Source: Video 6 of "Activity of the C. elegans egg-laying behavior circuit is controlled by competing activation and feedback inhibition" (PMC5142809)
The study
The authors record calcium in each cell type of the egg-laying circuit in freely moving adult hermaphrodite worms, and manipulate the circuit with mutations, optogenetics and drugs, to learn how the behaviour switches between inactive and active states.

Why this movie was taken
The four uv1 neuroendocrine cells sit where the uterine lumen meets the vulval canal. Here they express the calcium sensor GCaMP5 and calcium-independent mCherry from the ocr-2 promoter, in a lite-1 lin-15 background, with no drug or optogenetic stimulation. False colour shows the GCaMP5/mCherry ratio: red high calcium, blue low. The large panel shows the moving worm; the inset is cropped to the uv1 cells and stabilised. The title card says anterior left, ventral bottom. Focus is on the two right-side uv1 cells; the two left-side cells are out of focus. Text labels mark egg releases. The worm is between a coverslip and agar, and the stage is moved by hand. Recordings were made at 20 frames/s; playback speed and scale are not given.

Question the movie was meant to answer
Do the shape and calcium level of the uv1 cells change during an egg-laying active state, and if so, when relative to egg release?

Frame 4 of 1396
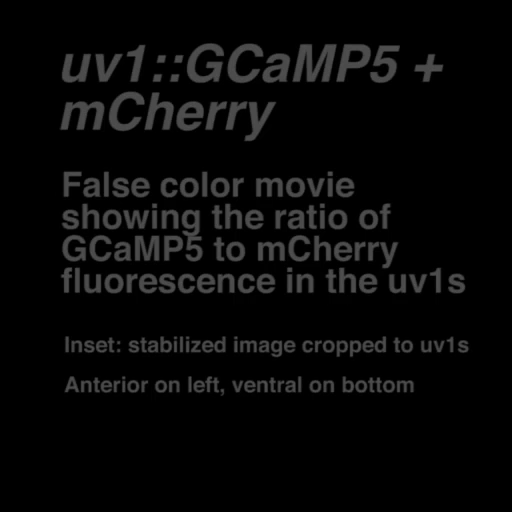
The egg-laying circuit of the adult hermaphrodite expels eggs from the uterus through the vulva, in active states of a few minutes separated by quiet periods of roughly twenty. From other work, the serotonergic HSN neurons promote the active state, the cholinergic VC neurons also synapse onto the vulval muscles, and contraction of those muscles opens the canal. The four uv1 cells join the uterus to the vulva, so every egg must squeeze past them. They contain tyramine and neuropeptides that inhibit egg laying, which makes them candidates for a brake that senses egg passage, and they express the TRPV channel subunit OCR-2, whose promoter drives the sensors here.

The experiment asks whether uv1 cells deform and raise their calcium around egg release, and in which order. If passage itself excites them, deformation should come with or just before the calcium rise; a rise well before any deformation would instead favour neural or chemical input. Because stretching and focus shifts alter both fluorophores, dividing GCaMP5 by mCherry helps separate calcium from movement.

No worm is visible yet, only the title card, so the resting shape and calcium of the uv1 cells, and the circuit's state, remain unknown.

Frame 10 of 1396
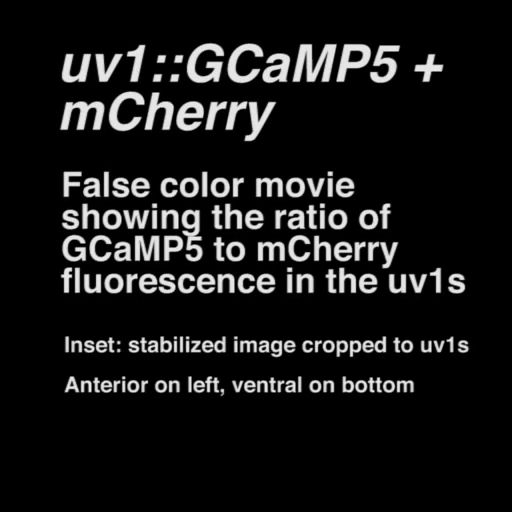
The uv1 cells are still out of view: only the title card has brightened, so this interval says nothing about their calcium, their shape or the state of the egg-laying circuit.

The card's orientation does set up how to read the cells once they appear. With anterior and ventral fixed, the uterus lies dorsal to the uv1 cells and the vulval opening ventral to them, so an egg on its way out should push past them from dorsal to ventral. The two in-focus cells on the right side probably flank the passage, one anterior and one posterior, in which case an egg should spread them apart or flatten them. Calcium rising in both together would fit a shared stimulus, whether stretch or a diffusible signal, while a rise in only one would suggest local contact or cell-specific input.

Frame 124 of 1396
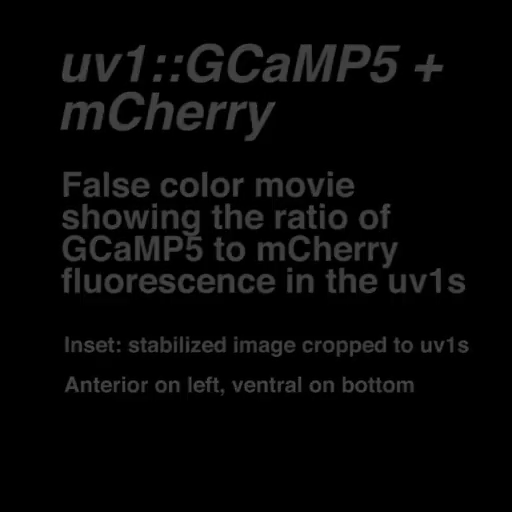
The uv1 cells have still not appeared. The title card is only fading out, so neither their calcium nor the state of the egg-laying circuit can be read from this interval.

Once the worm comes into view, the first thing to establish is how the uv1 cells behave between egg releases. From other work, the vulval muscles twitch weakly in phase with body bends without opening the canal enough to pass an egg. Such twitches would probably tug on the attached uv1 cells, so they offer a built-in comparison. If small tugs leave the GCaMP5/mCherry ratio low while the large distortion of a passing egg raises it, uv1 would appear to respond to strong deformation rather than to any movement, though a signal released alongside egg laying could give the same pattern.

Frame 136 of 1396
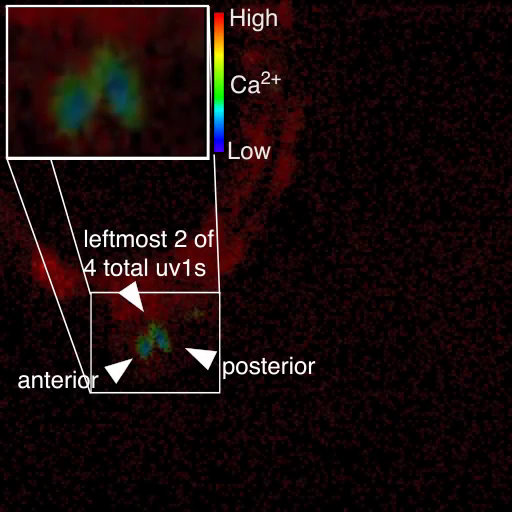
The uv1 cells start the recording at rest: GCaMP5/mCherry is low in the core of both the anterior and the posterior cell, and no egg release is marked. This is the baseline for judging any later rise. It fits a closed passage with little drive onto uv1, but cannot show whether the rest of the circuit is inactive or about to switch.

The two cells lie close together, converging dorsally and diverging ventrally like an inverted V, which supports the earlier guess that they flank the passage from front and back. With no egg between them, this narrow spacing is probably their undistorted shape. The label "leftmost 2 of 4" points from the dorsal side toward this same pair, and no second pair is resolved, so the other two uv1 cells are presumably out of focus.

The high ratio along the curved body is probably gut autofluorescence where mCherry is scarce, not calcium, and its mixing at the cell edges could explain their higher-ratio rims. Neither cell visibly changes its shape or ratio as the picture fades in.

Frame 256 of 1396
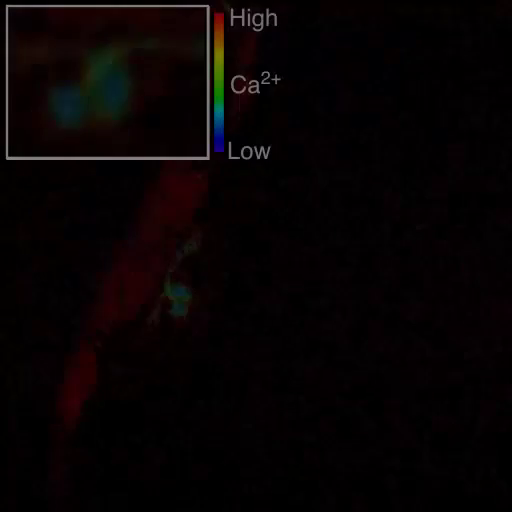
The uv1 cells are still at rest: the cores of both the anterior and posterior cells keep a low GCaMP5/mCherry ratio, although the worm is now in a different, straighter posture. The labelled view appears to have been held as a still, so my earlier baseline was really one time point, and its lack of change says nothing about stability. The new view is a second sample, and its dimness comes from the fade, not from falling calcium.

The anterior cell looks rounder and the posterior cell more upright, but their spacing is similar and no egg release is marked. Posture, tilt or focus probably explains this better than an egg pushing through. Low calcium in both postures hints that ordinary bending does not strongly excite uv1, though two samples could miss brief transients.

A thin process-like strand extends posteriorly from the dorsal edge of the posterior cell. It is probably a uv1 process: elsewhere, *ocr-2* regulatory sequences drive expression in uv1 and only a few head and tail neurons [PMC5398689], and uv1 cells extend thin processes along the uterine opening [PMC13345242]. Which of the four cells it belongs to is unclear.

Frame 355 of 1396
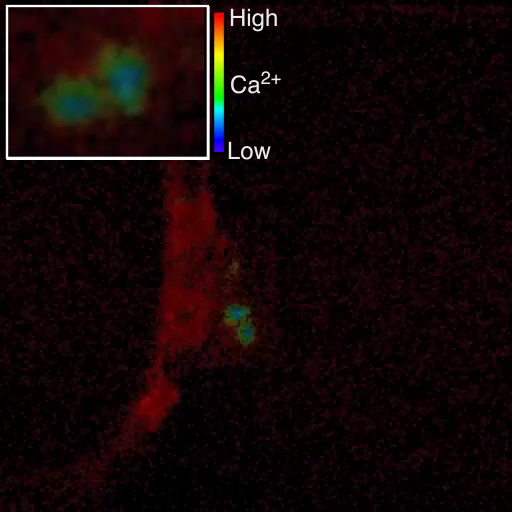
The uv1 cells stay in their low-calcium state as the worm changes posture, with no egg release marked and no gap opening between them. Both cores keep a low GCaMP5/mCherry ratio while the body straightens and then bends dorsally just in front of the vulva. The posterior cell's ratio looks slightly higher early on, but falls back at once and is probably movement or focus blur. This strengthens the earlier hint that ordinary locomotion does not strongly excite uv1; sparse samples could still miss brief transients.

The cells do change outline: the anterior cell ends wider along the body axis, while the posterior cell stays more dorsal and upright. The bend probably tugs or tilts them gently, and without a lasting calcium change or wide separation this does not look like an egg passing.

The process-like strand is lost from view, leaving a faint patch posterior to the cells, most likely because the tissue rotated out of focus rather than because a process retracted.

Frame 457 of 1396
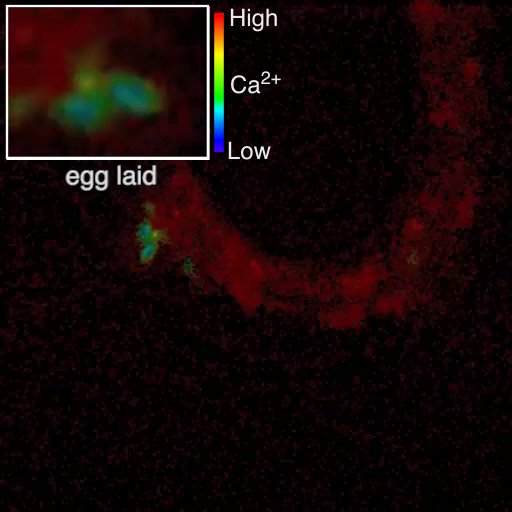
The circuit has now delivered its first marked egg, and the uv1 cells deform strongly around the release before any large calcium rise. Earlier in the interval both keep the low GCaMP5/mCherry cores and inverted V seen at rest. As the "egg laid" label fades in, their ventral ends splay, and the cells are then driven wide apart: the distance between their centres more than doubles and the posterior cell is drawn out along the body axis, with only a thin strand bridging the gap. By the end of the interval they have snapped back together as a flatter pair. The unlabelled egg is not visible, but this sequence fits vulval muscles opening the canal, the egg pushing between the cells, and the canal recoiling behind it.

The cores keep their resting ratio throughout the wide separation and look only slightly higher after the recoil, within what focus or tilt could cause. Deformation therefore precedes any large rise, which favours mechanical over earlier neural excitation if a rise follows. The bridging strand is probably a uv1 process, as these cells extend thin processes along the uterine opening [PMC13345242], and it leaves a higher-ratio patch dorsally between them. The worm is bent dorsally, so posture may contribute, but earlier dorsal bending did not drive the cells apart like this.

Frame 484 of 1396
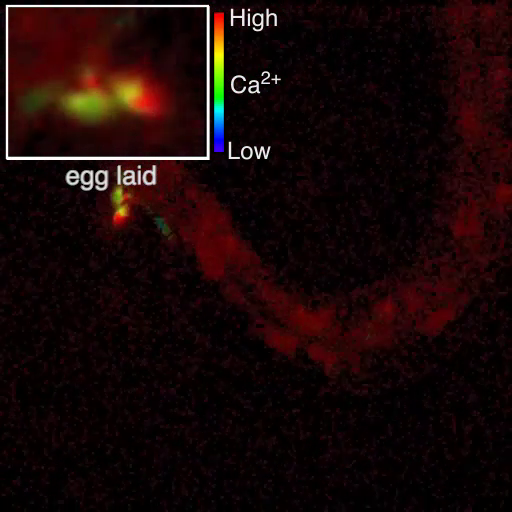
Both uv1 cells now respond to the egg with a strong calcium rise that follows their widest separation. The posterior cell leads: its GCaMP5/mCherry ratio climbs first, then reaches the top of the scale at its ventral-posterior end. The anterior cell follows to an intermediate level, and the small patch dorsally between them also rises. Most of the climb is quick, but the posterior end is still intensifying at the end of the interval.

The cells have already recoiled from the separation, and they stay close and shorten into compact ovals as calcium climbs, so the order is stretch, recoil, then calcium. This supports mechanical excitation by the passing egg, perhaps through stretch-gated calcium entry with a short delay, or through the recoil itself, although a signal released at egg laying could also act with a delay. The posterior cell's lead may reflect greater local strain, since it was drawn out most. Its extreme tip could be exaggerated by dim mCherry at the edge, but its core rises too. A thin *ocr-2*-expressing strand nearby stays low, arguing against a field-wide ratio artefact.

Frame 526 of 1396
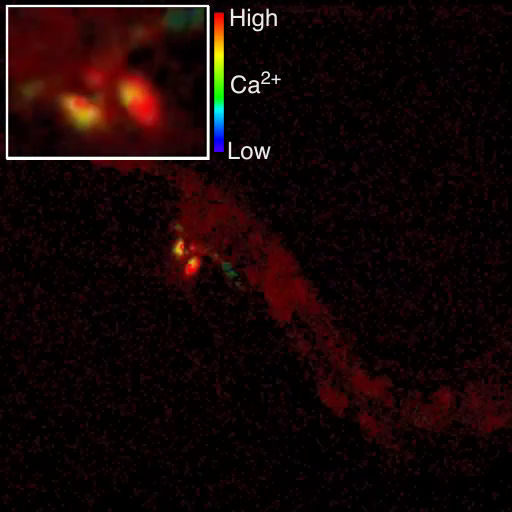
The uv1 cells keep gaining calcium after the release label fades, so the response outlasts the release itself. The anterior cell, which lagged before, climbs slowly at first. Its dorsal-anterior side then reaches the upper scale, while its ventral side stays somewhat lower. In the posterior cell, the high GCaMP5/mCherry ratio spreads from the ventral-posterior end through most of the cell. This could reflect calcium entry continuing, amplification by voltage-gated channels or internal stores, or slow clearance together with sensor kinetics. The nearby *ocr-2*-expressing strand stays low, so the rise is still confined to the uv1 region.

Late in the interval the cells draw apart into two tilted ovals, the posterior one more upright. With no new release marked, this could be the canal recoiling, another vulval muscle contraction or the body's changing bend. Because calcium was already high, this separation did not start the response, though it may help sustain it. High calcium should favour release of inhibitory tyramine and neuropeptides, but release is not visible here.

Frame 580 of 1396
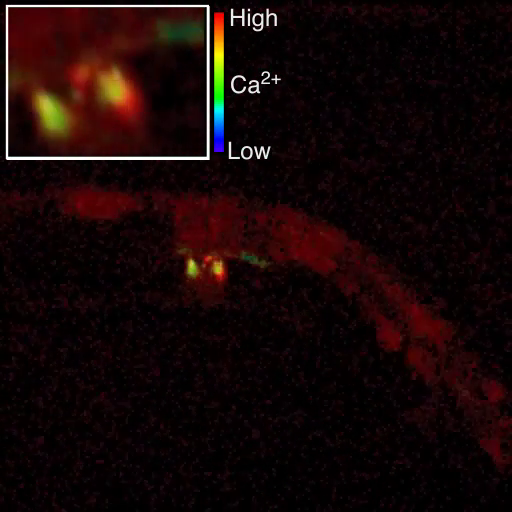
The uv1 cells have passed their peak and are clearing calcium, with no new egg release marked. The anterior cell, last to rise, falls first: its high dorsal-anterior patch is lost early, then the whole cell sinks slowly to an intermediate GCaMP5/mCherry ratio. The posterior cell holds near the top of the scale longer before its core drops to a similar level, leaving a high ventral-posterior edge. That edge may be residual calcium or a rim artefact where mCherry is dim. Pumping and reuptake probably now outpace entry, though slow sensor kinetics may stretch the decline. Both cells remain well above their resting level.

The cells stay apart and become more upright and parallel as the dorsal bend gives way to a straighter posture at the vulva. Calcium falls despite this spacing, which weakens my suggestion that separation sustained the response. A transient deformation or signal linked to egg passage fits better than spacing itself.

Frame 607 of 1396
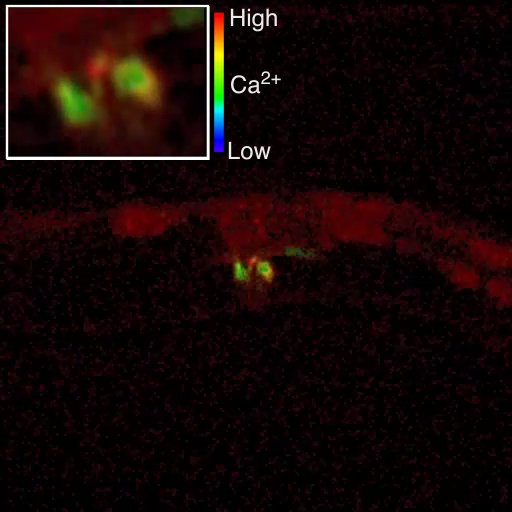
The uv1 cells keep clearing calcium, and no new egg release interrupts the decline. The GCaMP5/mCherry ratio sinks gradually in both cores to about mid-scale, slightly lower in the anterior cell for most of the interval, though the posterior core has nearly caught up by the end. The posterior cell's ventral-posterior edge holds near the top of the scale at first, then drops to an upper-middle level. A fixed rim artefact should not fall this way, so that edge probably held real residual calcium, although a change in focus could contribute. Both cells remain above rest, so one egg passage leaves a response that long outlasts the release.

The small patch dorsally between them stays high, so it may be a slower-clearing process or left-side cell, or ratio contamination where mCherry is dim.

The cells' spacing barely changes as the body straightens behind the vulva. Calcium therefore falls without the cells returning to their narrow resting arrangement, which again argues that spacing alone does not set it.

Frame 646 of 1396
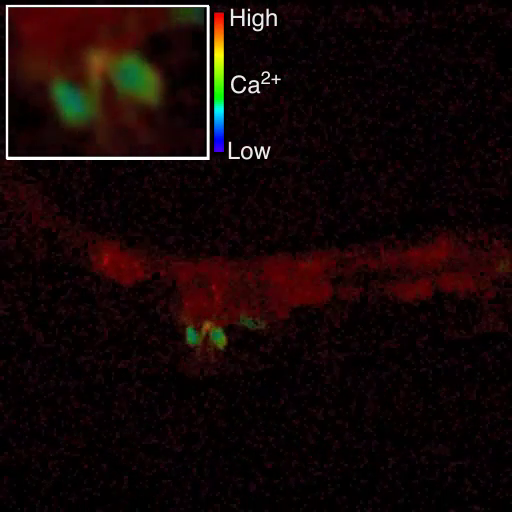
The uv1 cells are nearing their resting calcium with no further egg marked, so the response to one passage is ending. Both cores fall gradually and almost in parallel from mid-scale to a lower-middle GCaMP5/mCherry ratio, the anterior cell slightly ahead. The posterior cell's ventral-posterior edge also declines but still lags, probably because calcium rose most there. Clearance evidently exceeds any remaining entry, though neither core has reached its earlier baseline.

The small patch dorsally between the cells also dims from the top of the scale to upper-middle. This delayed decline makes a slower-clearing process or left-side uv1 cell more likely than fixed contamination, though a focus change could contribute.

The body passes from a ventral curve behind the vulva into a dorsal bend, yet calcium keeps falling and the cells remain apart. The first egg left during a dorsal bend, so this is a useful comparison: bending alone, at least to this degree, does not re-excite uv1, leaving egg passage, or a signal accompanying it, as the likelier trigger.

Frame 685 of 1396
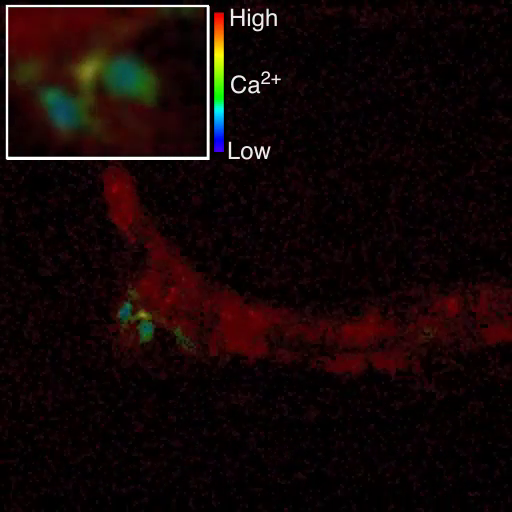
The uv1 cells have almost finished clearing the calcium left by the first egg, and no second release is marked. The GCaMP5/mCherry ratio in both cores slips from lower-middle into the low part of the scale, with the anterior cell still slightly ahead. The posterior cell's ventral-posterior edge and the small dorsal patch between the cells fall too, the patch only to upper-middle, so those places lag the cores as before. Pumps probably now have little calcium left to remove.

The dorsal bend deepens and comes to include the vulva, yet calcium keeps falling in both cells. This is a stronger test than the last one, and it further weakens posture as the trigger. The cells stay apart, so separation has now persisted almost down to resting calcium.

A faint *ocr-2*-expressing patch emerges just anterior and dorsal to the anterior cell. It may be a process or a left-side uv1 cell turning into focus as the body bends, rather than a new response.

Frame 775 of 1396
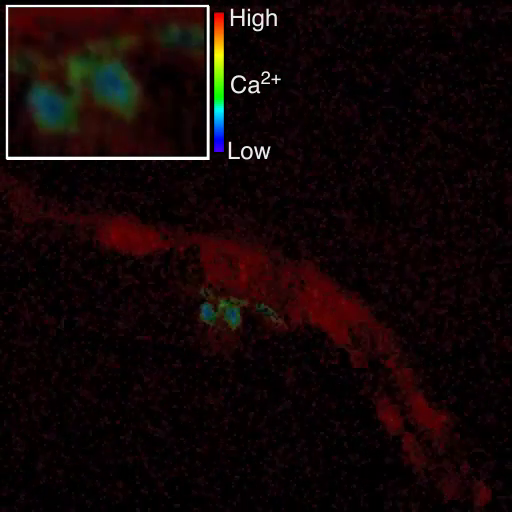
Both uv1 cells have returned close to their resting calcium, so the response to the first egg is essentially over before any second release is marked. Their cores sink slowly from the low part of the scale to a GCaMP5/mCherry ratio near the opening baseline. The posterior cell's ventral-posterior edge no longer stands out from the mid-scale rim around both cells. The small dorsal patch between them drops from upper-middle to about mid-scale, finishing last; a slower-clearing process or left-side cell still fits, with focus as a possible contributor.

The body straightens out of its dorsal bend and then curves ventrally behind the vulva without re-exciting either cell. Bending in both directions has therefore now failed to raise calcium. The cells stay apart as two tilted ovals, so low calcium does not require the narrow resting arrangement.

The strand behind the posterior cell runs into the dorsal patch early in the interval and still reaches toward it at the end, making a uv1 process the likeliest identity for both, though they could belong to a left-side cell.

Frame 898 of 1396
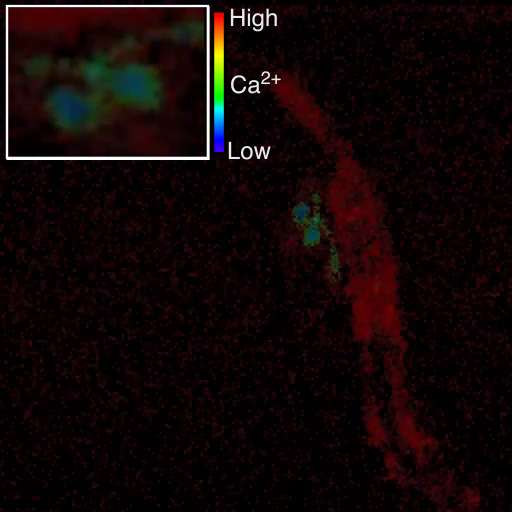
Both uv1 cells now stay at rest, with the response to the first egg over and no second release marked. Both cores hold a low GCaMP5/mCherry ratio with no new transient, and the small dorsal patch between them slips only slightly below mid-scale. Calcium entry and removal have probably come back into balance.

The body again bends dorsally at and just behind the vulva, then reverses into a mild ventral curve there. Neither bend raises calcium, so another cycle of locomotion fails to do what egg passage did. The posterior cell tilts from upright to a broader oval along the body axis without a calcium rise, suggesting that a modest change of outline is not enough either, although part of it may be rotation. The cells remain apart.

The strand behind the posterior cell again appears joined to the dorsal patch midway through, strengthening the case for a uv1 process, though it could come from a left-side cell. Quiet uv1 cells cannot show whether the wider circuit is still active.

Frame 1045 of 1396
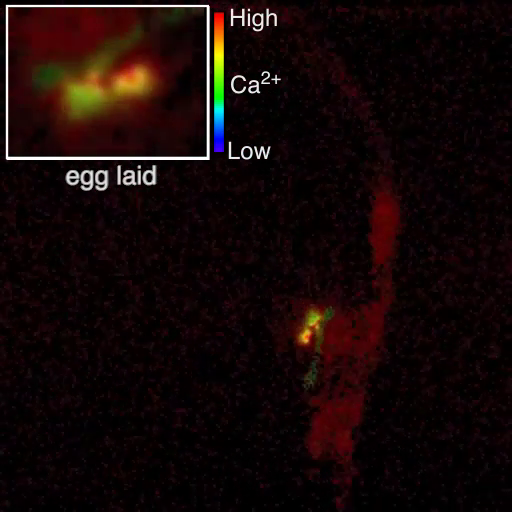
The circuit has released a second marked egg, and both uv1 cells again deform first and then fill with calcium, so the first response was not a one-off. They rest with low GCaMP5/mCherry cores, already apart, as a dorsal bend develops at the vulva. As the "egg laid" label fades in, the posterior cell is drawn out along the body axis and the two are pushed to about the same wide separation as at the first release, yet both cores stay low. They then snap together into an almost continuous band, and only with this recoil does calcium climb through mid-scale.

The order is therefore stretch, recoil, then calcium, as before, which supports passage-linked mechanical excitation but does not exclude a coincident signal. This time the anterior cell rises first; the posterior cell overtakes it as both shorten, nearing the top of the scale while the anterior cell holds at upper-middle. A fixed lead by the posterior cell is thus unlikely. The dorsal patch between them rises too, while the distal strand stays low.

Earlier dorsal bends left calcium low, so this bend alone is an unlikely trigger. In other work, activating uv1 right after the first egg delays the next one [PMC5398689]; here the first response did not prevent this release, so any inhibition was partial, temporary or cumulative.

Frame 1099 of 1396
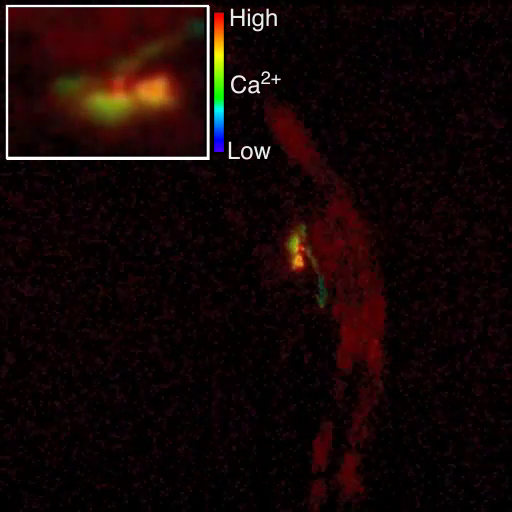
The second uv1 calcium response peaks after the egg is out, then starts to fall in the posterior cell. That cell's GCaMP5/mCherry ratio climbs to the top of the scale as the release label goes, holds there, then drops back late in the interval. The anterior cell stays on an upper-middle plateau. The posterior cell has therefore responded more strongly to both eggs, although it led only the first, perhaps because it is strained more or is better coupled to the trigger. Calcium removal has probably begun to overtake entry there, although the cell remains far above rest.

The dorsal patch between the cells reaches the top of the scale and is still high as the posterior cell declines, repeating its earlier lag. The strand again runs clearly into this patch, with a higher ratio near it than at its distal end. This suggests a uv1 process with calcium falling along its length, though gut autofluorescence may contribute.

The cells stay close and compact after their recoil rather than drawing apart again, so a strong response can be held without continued separation; the wide spacing was brief and came before the peak. A ventral bend shifts back toward the vulva meanwhile, without a matching anterior rise.

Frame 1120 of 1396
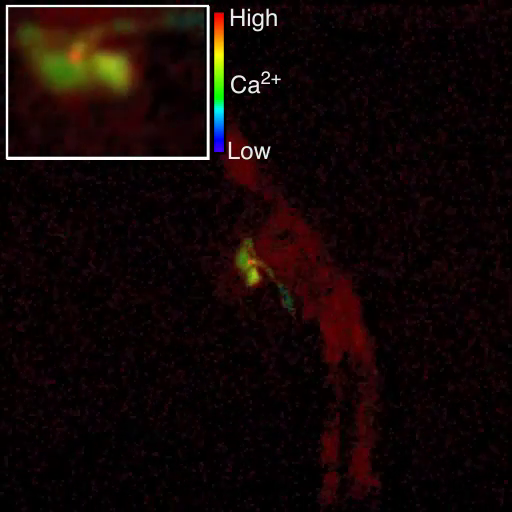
Both uv1 cells are now clearing the calcium from the second egg, with no new release marked. The posterior cell's GCaMP5/mCherry ratio drops quickly from near the top of the scale at first, then more slowly to upper-middle. The anterior cell leaves its plateau and slides toward mid-scale, so the gap between them narrows. After the first egg the anterior cell fell first. Here the posterior cell did, so a fixed difference in pumping is unlikely to set the order; how long entry lasts in each cell may matter more.

The dorsal patch stays near the top of the scale and falls only slightly, lagging the cell bodies again, while the distal strand remains low. Slow local clearance is possible, though gut autofluorescence could exaggerate the patch.

The cells remain close as they tilt and become more distinct, and the ventral bend at the vulva persists. Calcium thus falls whether the cells stay close, as now, or lie apart, as after the first egg, which fits a transient trigger.

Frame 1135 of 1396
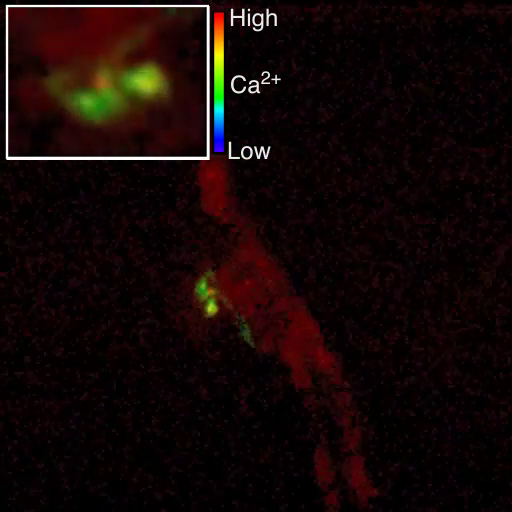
The uv1 cells are still clearing calcium from the second egg, but more slowly, and no new release is marked. The anterior cell's GCaMP5/mCherry ratio eases to about mid-scale, while the posterior cell hovers at upper-middle with no clear further fall. The quick first drop in the posterior cell has therefore given way to a slow phase. Calcium entry has probably largely ended, with slow pumping, release from internal buffers or sensor kinetics setting the tail, although some continued entry in the posterior cell cannot be excluded.

The gap between the cells has not kept narrowing, so my last note made too much of that convergence: the posterior cell fell first, but it still holds more calcium, as after the first egg.

The dorsal patch fades but keeps a higher ratio than either cell body, and the distal strand stays low. The ventral bend around the vulva relaxes without re-exciting either cell, again separating the response from posture.

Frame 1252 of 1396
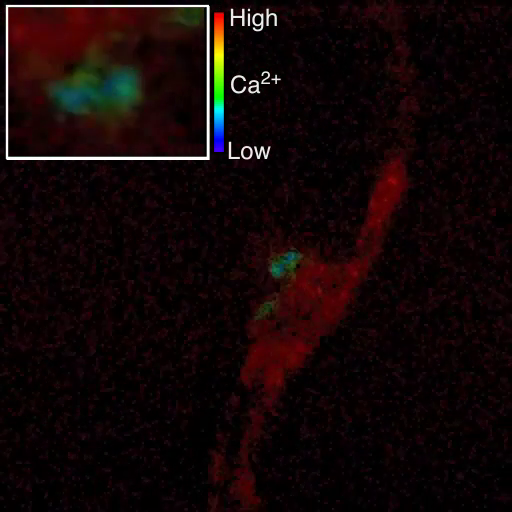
Both uv1 cells now return almost to resting calcium after the second egg, with no new release marked. The fall is quickest at first: both cores drop from the middle of the GCaMP5/mCherry scale to its lower part, the anterior cell reaching it first. They then level off, with the posterior cell only slightly higher. The posterior plateau I described last was therefore a brief pause, not the start of a slow tail.

If playback speed is constant, this response is only moderately shorter than the first: each cell spends about four-fifths as long above mid-scale. The two falls are also similar in pace, so clearance probably works much the same after each egg, and slightly longer calcium entry or a larger load may have prolonged the first response.

The dorsal patch again lags, fading to about mid-scale or below. The body passes through a dorsal bend at the vulva and straightens without re-exciting either cell. The cells end close together, nearer their narrow resting spacing, so this recovery, unlike the first, leaves them neither separated nor strongly flattened.

